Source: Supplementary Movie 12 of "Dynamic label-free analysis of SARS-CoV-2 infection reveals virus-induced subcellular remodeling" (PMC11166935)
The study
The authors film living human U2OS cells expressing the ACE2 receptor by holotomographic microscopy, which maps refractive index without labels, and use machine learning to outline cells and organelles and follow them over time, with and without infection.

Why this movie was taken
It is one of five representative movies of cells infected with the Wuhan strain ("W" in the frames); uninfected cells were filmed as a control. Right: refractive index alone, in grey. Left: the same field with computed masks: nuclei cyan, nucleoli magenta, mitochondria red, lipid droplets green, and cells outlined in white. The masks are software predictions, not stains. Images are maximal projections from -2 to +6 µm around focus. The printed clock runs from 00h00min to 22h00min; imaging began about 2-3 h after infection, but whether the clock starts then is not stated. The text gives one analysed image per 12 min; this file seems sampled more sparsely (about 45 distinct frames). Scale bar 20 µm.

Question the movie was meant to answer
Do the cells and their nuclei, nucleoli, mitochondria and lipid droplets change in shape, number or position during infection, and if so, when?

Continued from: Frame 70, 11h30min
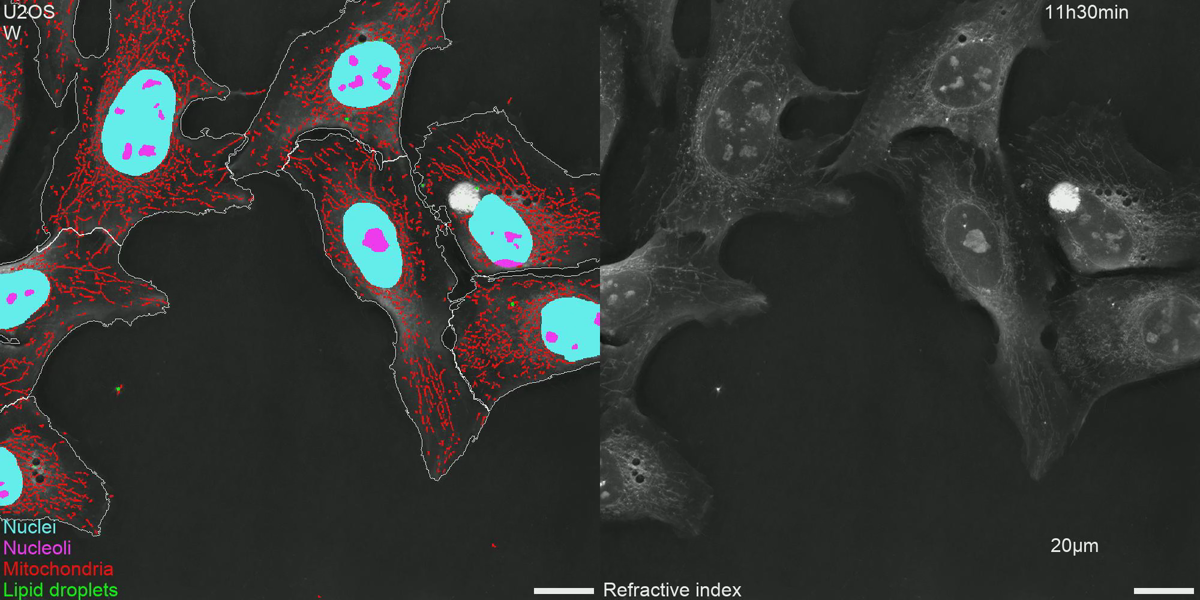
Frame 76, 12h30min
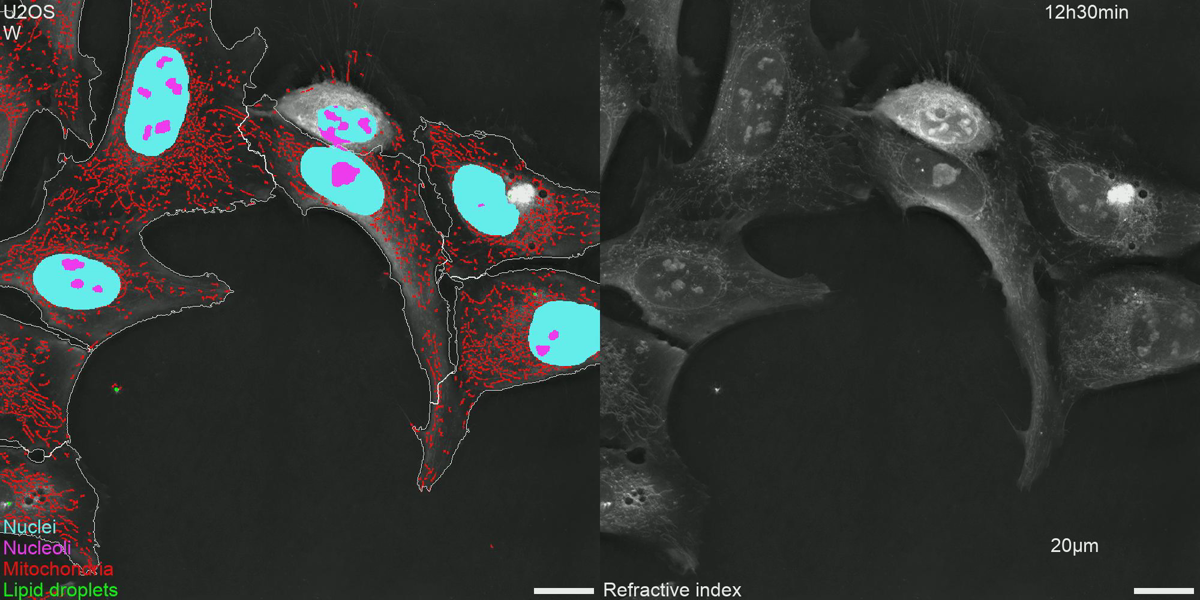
The recoiled cell has now lost its forward hold. By 12h00min it had narrowed and pulled its nucleus away from the central cell; within the next half hour it snapped back about 25 µm and compacted against that cell, leaving retraction fibres behind. Failed front adhesions under actomyosin tension probably explain this. Its dry mass is now packed into a thick body, but nucleoli persist and there are no obvious blebs, arguing against mitosis or overt death; its scalloped nuclear mask is doubtful.

The central cell's nucleus advances about 23 µm while its rear tip stays anchored, stretching a long tail. The upper cell spreads to meet it. The upper cell's mitochondria look shorter and scattered, but its earlier fragmentation reversed, so fission remains uncertain.

The right-hand cell's granular body crosses its nucleus to the vacuole-rich side. This notched the mask in passing and still leaves its uptake unresolved. Vacuoles remain few here and at lower left, nucleoli compact, and droplets scarce.

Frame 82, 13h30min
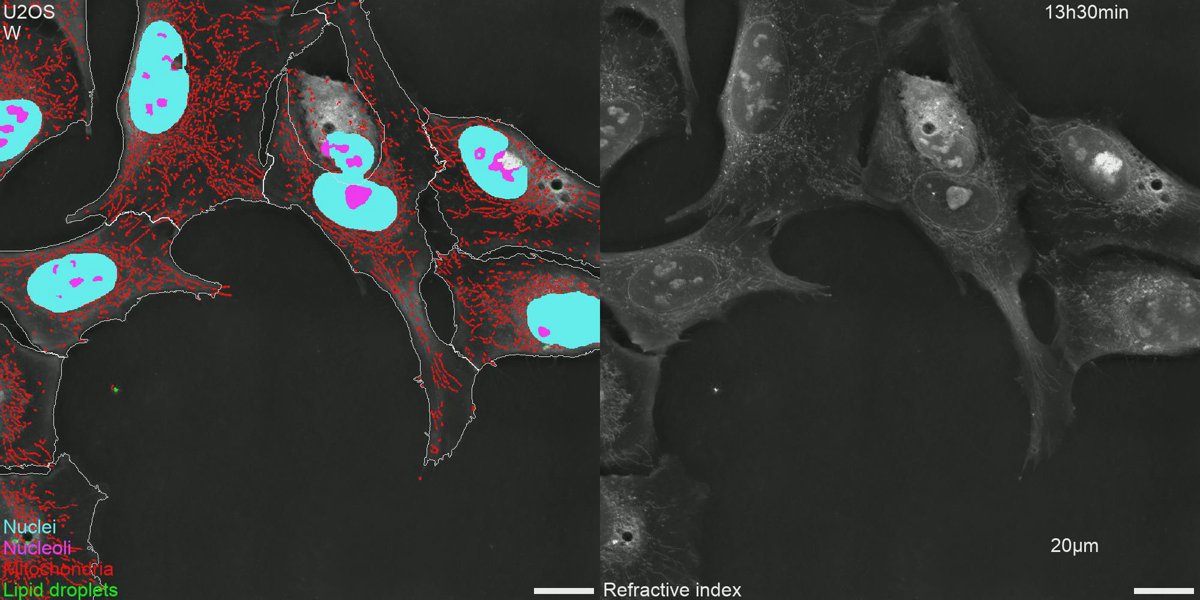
The recoiled cell is beginning to relax, while the central cell spreads around it. It turned and elongated by 13h00min, and its packed dry mass has thinned somewhat; persistent nucleoli again argue against mitosis. The two nuclei now lie close enough for their masks to join. Spike-ACE2 contact can fuse cells into syncytia, but the sharp step in dry mass around the recoiled cell suggests overlap. Lamellae extend beside it, though their ownership is uncertain. The central cell's nucleus moved back about 8 µm and broadened, so its forward stretch has eased.

One larger vacuole now stands out in each of the recoiled, right-hand and lower-left cells. In the right-hand cell it is about 3 µm wide and lies among roughly five small ones, so vacuoles have not become fewer there; at lower left, three have given way to one. Endosomes may be fusing or swelling, possibly because of infection, but earlier ones faded.

The upper cell spreads a broad lamella yet keeps short, scattered mitochondria, while the right-hand cell has long threads. That makes a cell-specific change, perhaps fission, more plausible. The granular body now overlies the right-hand nucleus, so nucleoli predicted around it are doubtful; droplets remain scarce.

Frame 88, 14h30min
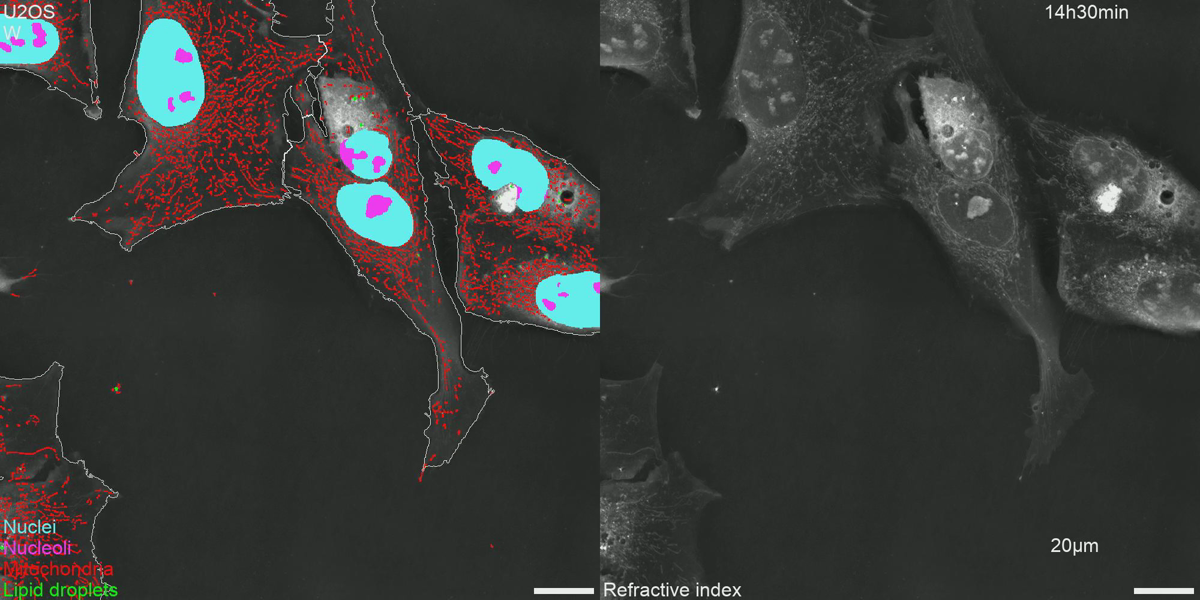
The cell at the left has retreated, while the upper cell spreads toward the freed space. By 14h00min its nucleus had moved back about 14 µm and its front was drawn into thin retraction fibres, with strands still joined to the upper cell; by 14h30min these were gone and only its tip remains in view. Lost front adhesions under actomyosin tension probably explain this. The upper cell then filled out its stretched edge into a lamella, and its nucleus broadened. Some longer mitochondrial threads return beside that nucleus, weakening the case for sustained fission.

The recoiled and central nuclei separate again, and a bare gap opens along the recoiled cell's sharp edge, favouring overlap over fusion. The recoiled cell's vacuole fades, and a few dense spots are predicted as lipid droplets, too few to call accumulation. The right-hand cell keeps its large vacuole and a few smaller ones, while its granular body slides to the nuclear rim. Nucleoli persist. The lower-left vacuole drifted toward the field edge, so its disappearance isn't evidence of loss.

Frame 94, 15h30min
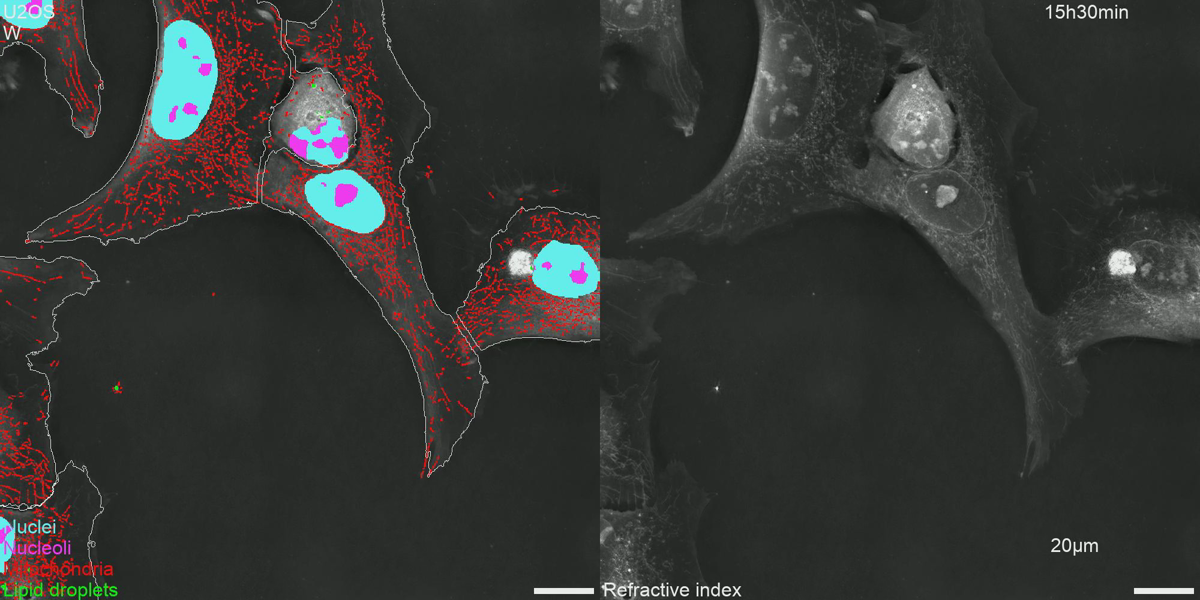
The right-hand cell has let go and re-spread, while the recoiled cell rounds up again. By 15h00min the right-hand cell pulled its nucleus back about 30 µm, leaving retraction fibres over the vacated substrate; a vacuole near the nucleus supports its identity. Its dry mass packed tightly, then thinned by 15h30min as a new lamella reached the central cell, so lost adhesion followed by actin-driven spreading is likely. The granular body followed more slowly than the nucleus and now lies at its rim, leaving uptake unresolved. The large vacuole is now out of view.

The recoiled cell is compact and dense, with a sharp gap around it, so my "beginning to relax" reading at 13h30min did not last. Nucleoli persist, without blebs, but repeated rounding makes early distress, perhaps from infection, plausible; its ragged nuclear and large nucleolar masks are doubtful. The central cell spreads beside it and widens its tail, into which mitochondrial threads extend. The upper cell lengthens, its nucleus narrowing with it. Lipid droplets stay scarce.

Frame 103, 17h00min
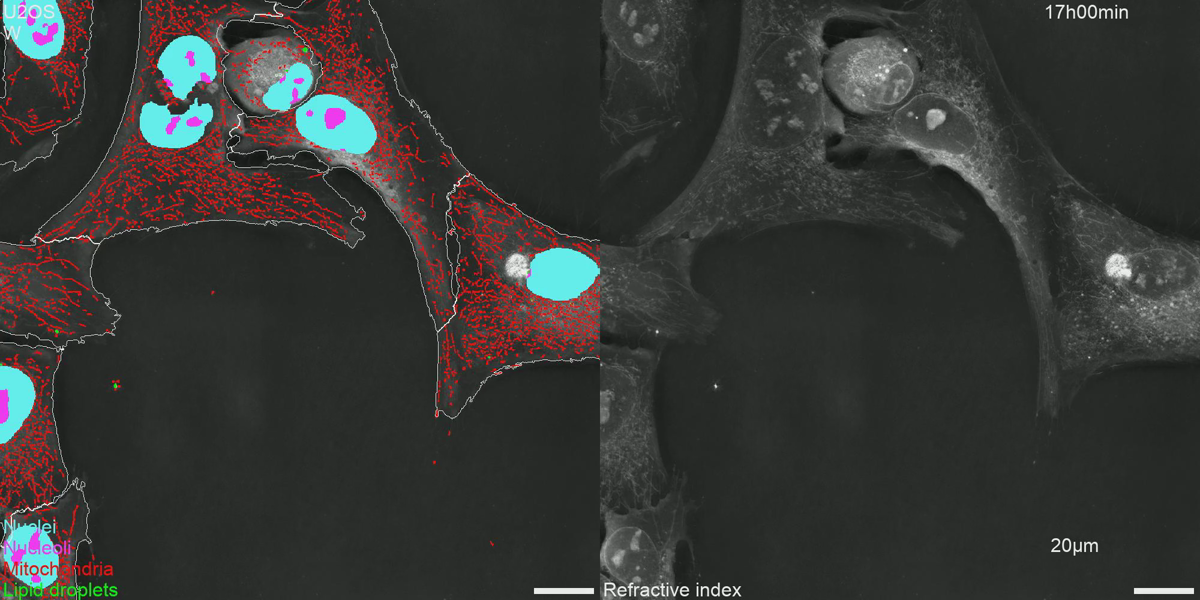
The recoiled cell stays rounded while its neighbours spread and tug around it. It was tightest at 16h00min; its dry mass then looks less packed, and from 16h30min a nucleus with a continuous rim and nucleoli shows at its side, with bright granules beside it. That argues against mitosis, and without blebs overt death remains unproven; sustained loss of adhesion or infection-related distress could both keep it round.

By 16h30min the upper cell pushes an arm beneath the central cell, with long mitochondria aligned along it, probably on microtubules. Gaps then open between these cells, suggesting contractile pulling. The central cell's tail thins while its lamella reaches the right-hand cell, which has spread into a broad triangle. A few small vacuoles appear along the central cell's thickened edge, too few to call viral.

The right-hand cell now shows many small, round, dense granules clustered on one side of its nucleus. Few are predicted as lipid droplets, so droplets, endolysosomes and rounded mitochondria all remain possible. The field as a whole still has only about five predicted droplets.

The upper nucleus is predicted as two pieces, but nucleoli lie within the break, so poor segmentation of a flattened nucleus is likelier than division. The right-hand nucleoli also persist despite missing masks.

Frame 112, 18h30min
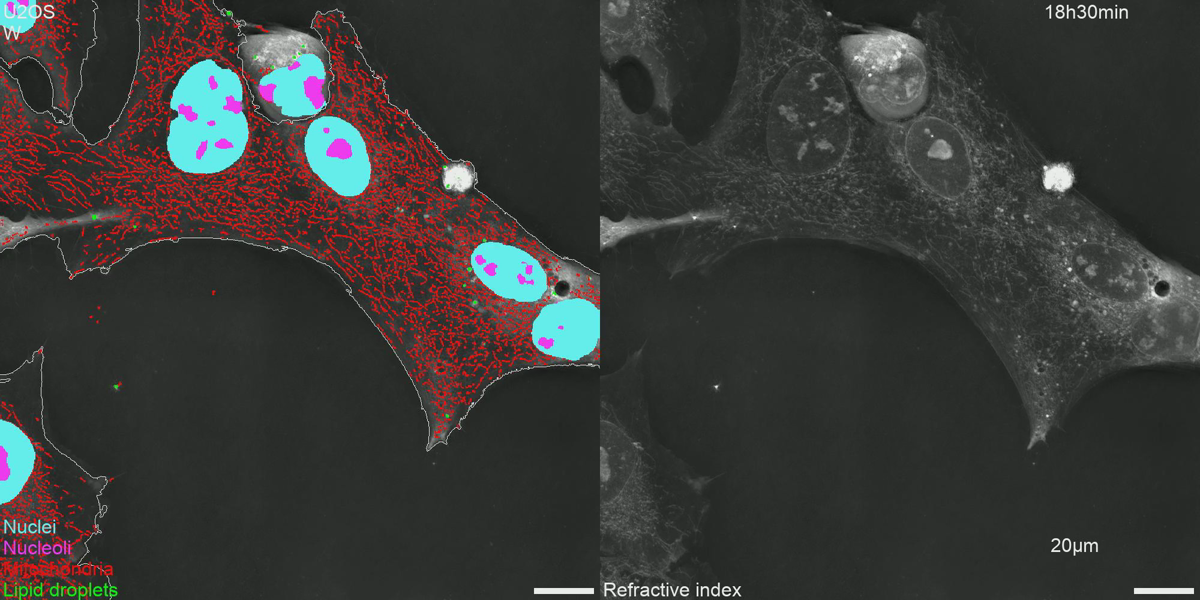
Several cells now look like one continuous sheet, raising the possibility of spike-driven fusion. The border between the central and right-hand cells disappears by 17h30min and that with the upper cell by 18h00min; their remaining gap then closes, leaving mitochondria spread without an obvious boundary. In other U2OS cultures, spike on one cell binds ACE2 on its neighbour and fuses them into syncytia (PMC8104966). Flattened, overlapping lamellae could hide borders too, so without content mixing this remains a suspicion.

The right-hand nucleus first moved outward, then about 20 µm inward by 18h30min, with a second nucleus entering beside it. Nuclear gathering would fit a syncytium, but crawling could also explain it. A large dilute vacuole, or possibly a gap, lies next to these nuclei, with small vacuoles nearby.

Predicted lipid droplets begin to rise, from about 5 at 17h00min to about 16, several of them beside the right-hand nucleus. The cell-covered area grows far less, so this is not just more cytoplasm in view.

The granular body now bulges from the outer edge, favouring surface-bound debris. The upper nucleus shows one continuous rim, confirming that its split mask was wrong. The recoiled cell stays rounded, with dense granules beside its nucleus, while the left cell contracts to a thick tail. Nucleoli persist.

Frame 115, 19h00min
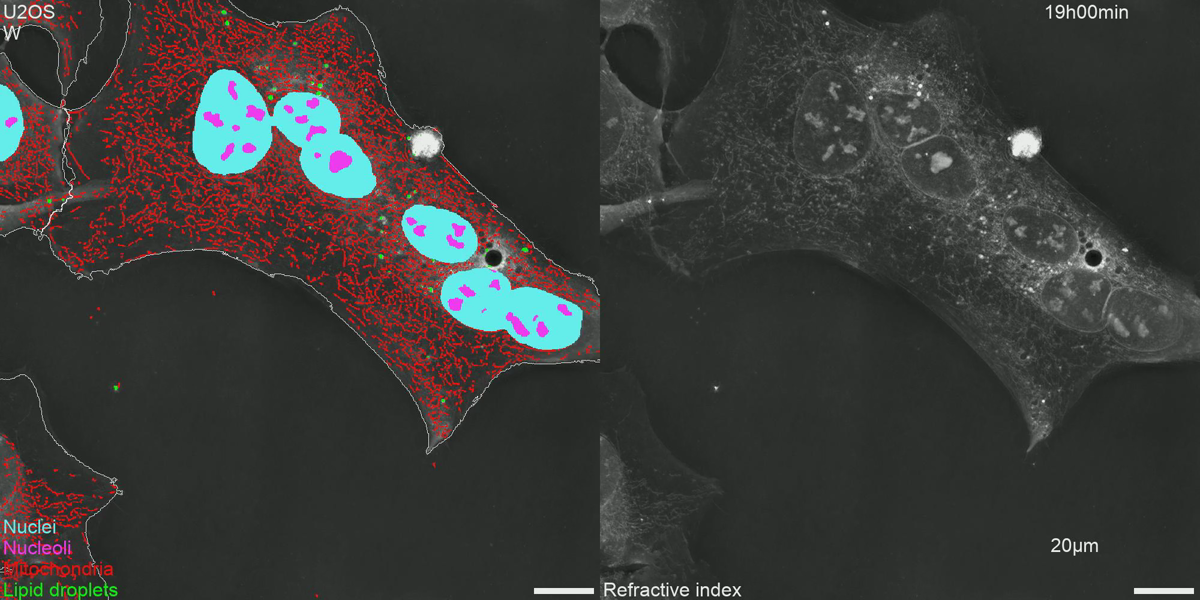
The rounded recoiled cell has given up its separate body within half an hour, which makes spike-driven fusion the likeliest reading. Its sharp border and packed dry mass are gone. A flat oval nucleus with several nucleoli, most probably its own, now presses against the central nucleus, with dense granules scattered beside it. Simple re-spreading over its neighbours could look similar, and content mixing is still unproven, but the intact nucleus argues against my earlier worry that it was dying.

Six nuclei now lie within one outline. The right-hand nucleus and the one beside it move inward by roughly 27 and 33 µm, and a third enters behind them, while the sheet's lower tip stays anchored. This favours movement within shared cytoplasm over crawling, probably by dynein on microtubules or by contractile flow. The large vacuole travels with these nuclei, so it is not a gap; smaller ones flank it.

Predicted lipid droplets rise again, from about 16 to 24. About seven lie around the newly flattened nucleus, so some of its bright granules are probably droplets that the recoiled cell brought with it. Long mitochondrial threads are harder to find below the nuclei, but predicted lengths do not shorten across the sheet, so spreading may account for this. Nucleoli persist.

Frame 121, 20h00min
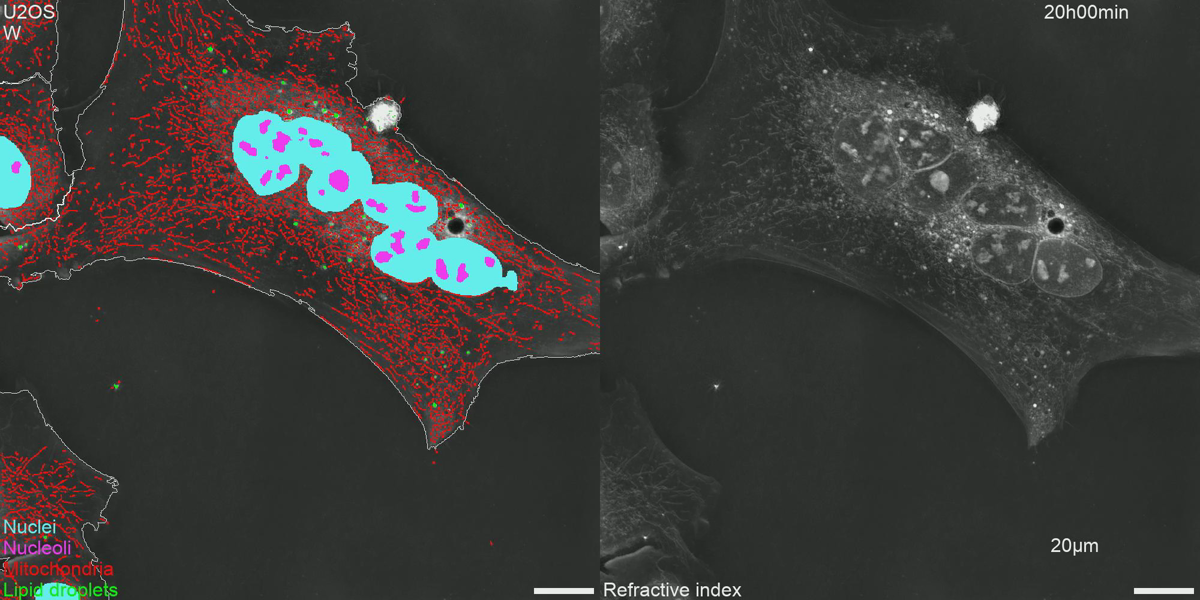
The apparent syncytium is now drawing its six nuclei into one tight cluster, which strengthens the fusion reading. The chain shortens from about 120 to 75 µm, mostly in the first half hour, when the outermost nucleus moves inward by about 25 µm. The lower tip stays anchored and the arm behind that nucleus remains full of cytoplasm, so the nuclei are moving inside a shared body, probably by dynein on microtubules or by actomyosin flow. In U2OS cells fused by spike and ACE2, nuclei also clump at the centre of the syncytium (PMC8104966).

The vacuole and dense perinuclear granules stay with the nuclei. Each nucleus keeps its own rim, with flattened contacts between neighbours, so the joined mask does not mean that nuclei have fused, and the bud on the outermost one is false. Their summed projected area falls by about a fifth, probably because crowded nuclei become less flattened, though overlap hides part of some.

Predicted lipid droplets level off at about 30 by 19h30min, a density roughly five times that before 17h30min, so the rise persists rather than flickering. A few longer mitochondrial threads return at the left and below. The granular body slides about 17 µm along the edge, fitting surface-bound debris carried by cortical flow. Nucleoli persist, one rounder than before.

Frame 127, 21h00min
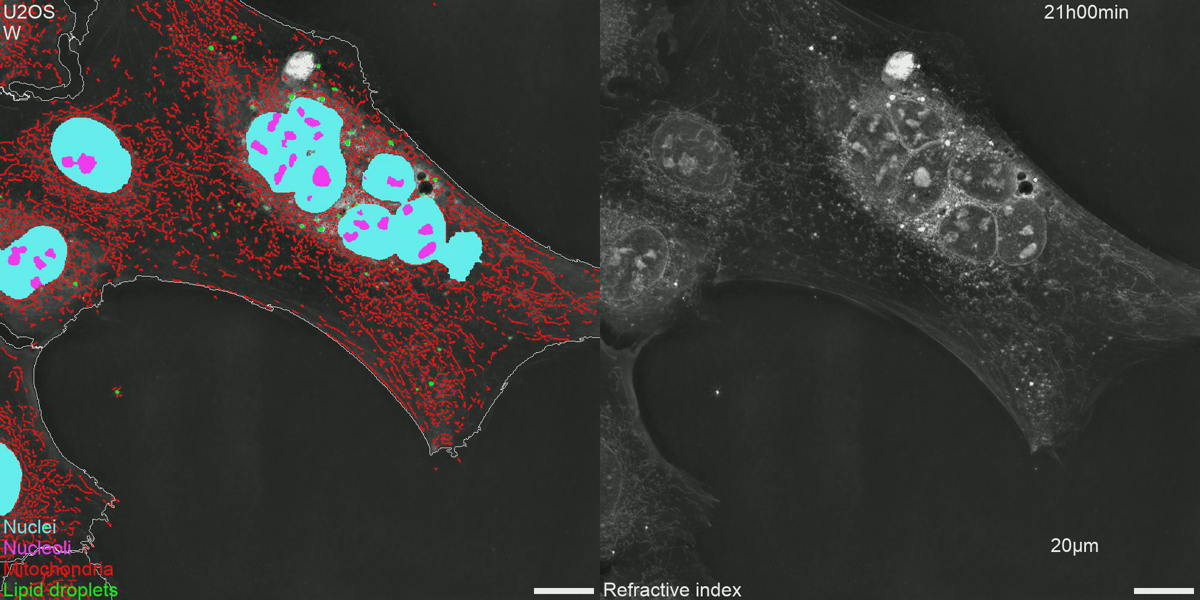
The apparent syncytium packs its six nuclei tighter and is probably taking in another cell. The nuclear chain shortens from about 75 to 60 µm and folds into a ring-like, two-row cluster around dense granules. Some of these granules are predicted as lipid droplets, which have a high refractive index; others could be endolysosomes or Golgi gathered at pooled centrosomes, which would fit dynein-driven nuclear gathering. Nuclear rims stay distinct, so the nuclei are not fusing; the ragged extra nucleus predicted beside the cluster has no counterpart in refractive index.

The left neighbour loses its visible border by 20h30min, and its nucleus then moves inward about 28 µm by 21h00min. This repeats the earlier sequence and suggests another spike-driven fusion, though overlap followed by crawling remains possible. A second nucleus enters below it, but this cell's thick, rounded edge remains distinct, so its inclusion in the outline is doubtful.

The large vacuole shrinks from about 5 to 4 µm beside a smaller one, arguing against steady swelling. The granular body slides about 30 µm over the cell, mostly after 20h30min, probably with cortical flow. Mitochondria form longer threads in the right arm but shorter pieces toward the left. Nucleoli persist, and predicted droplets hold at about 30, well above their earlier level.

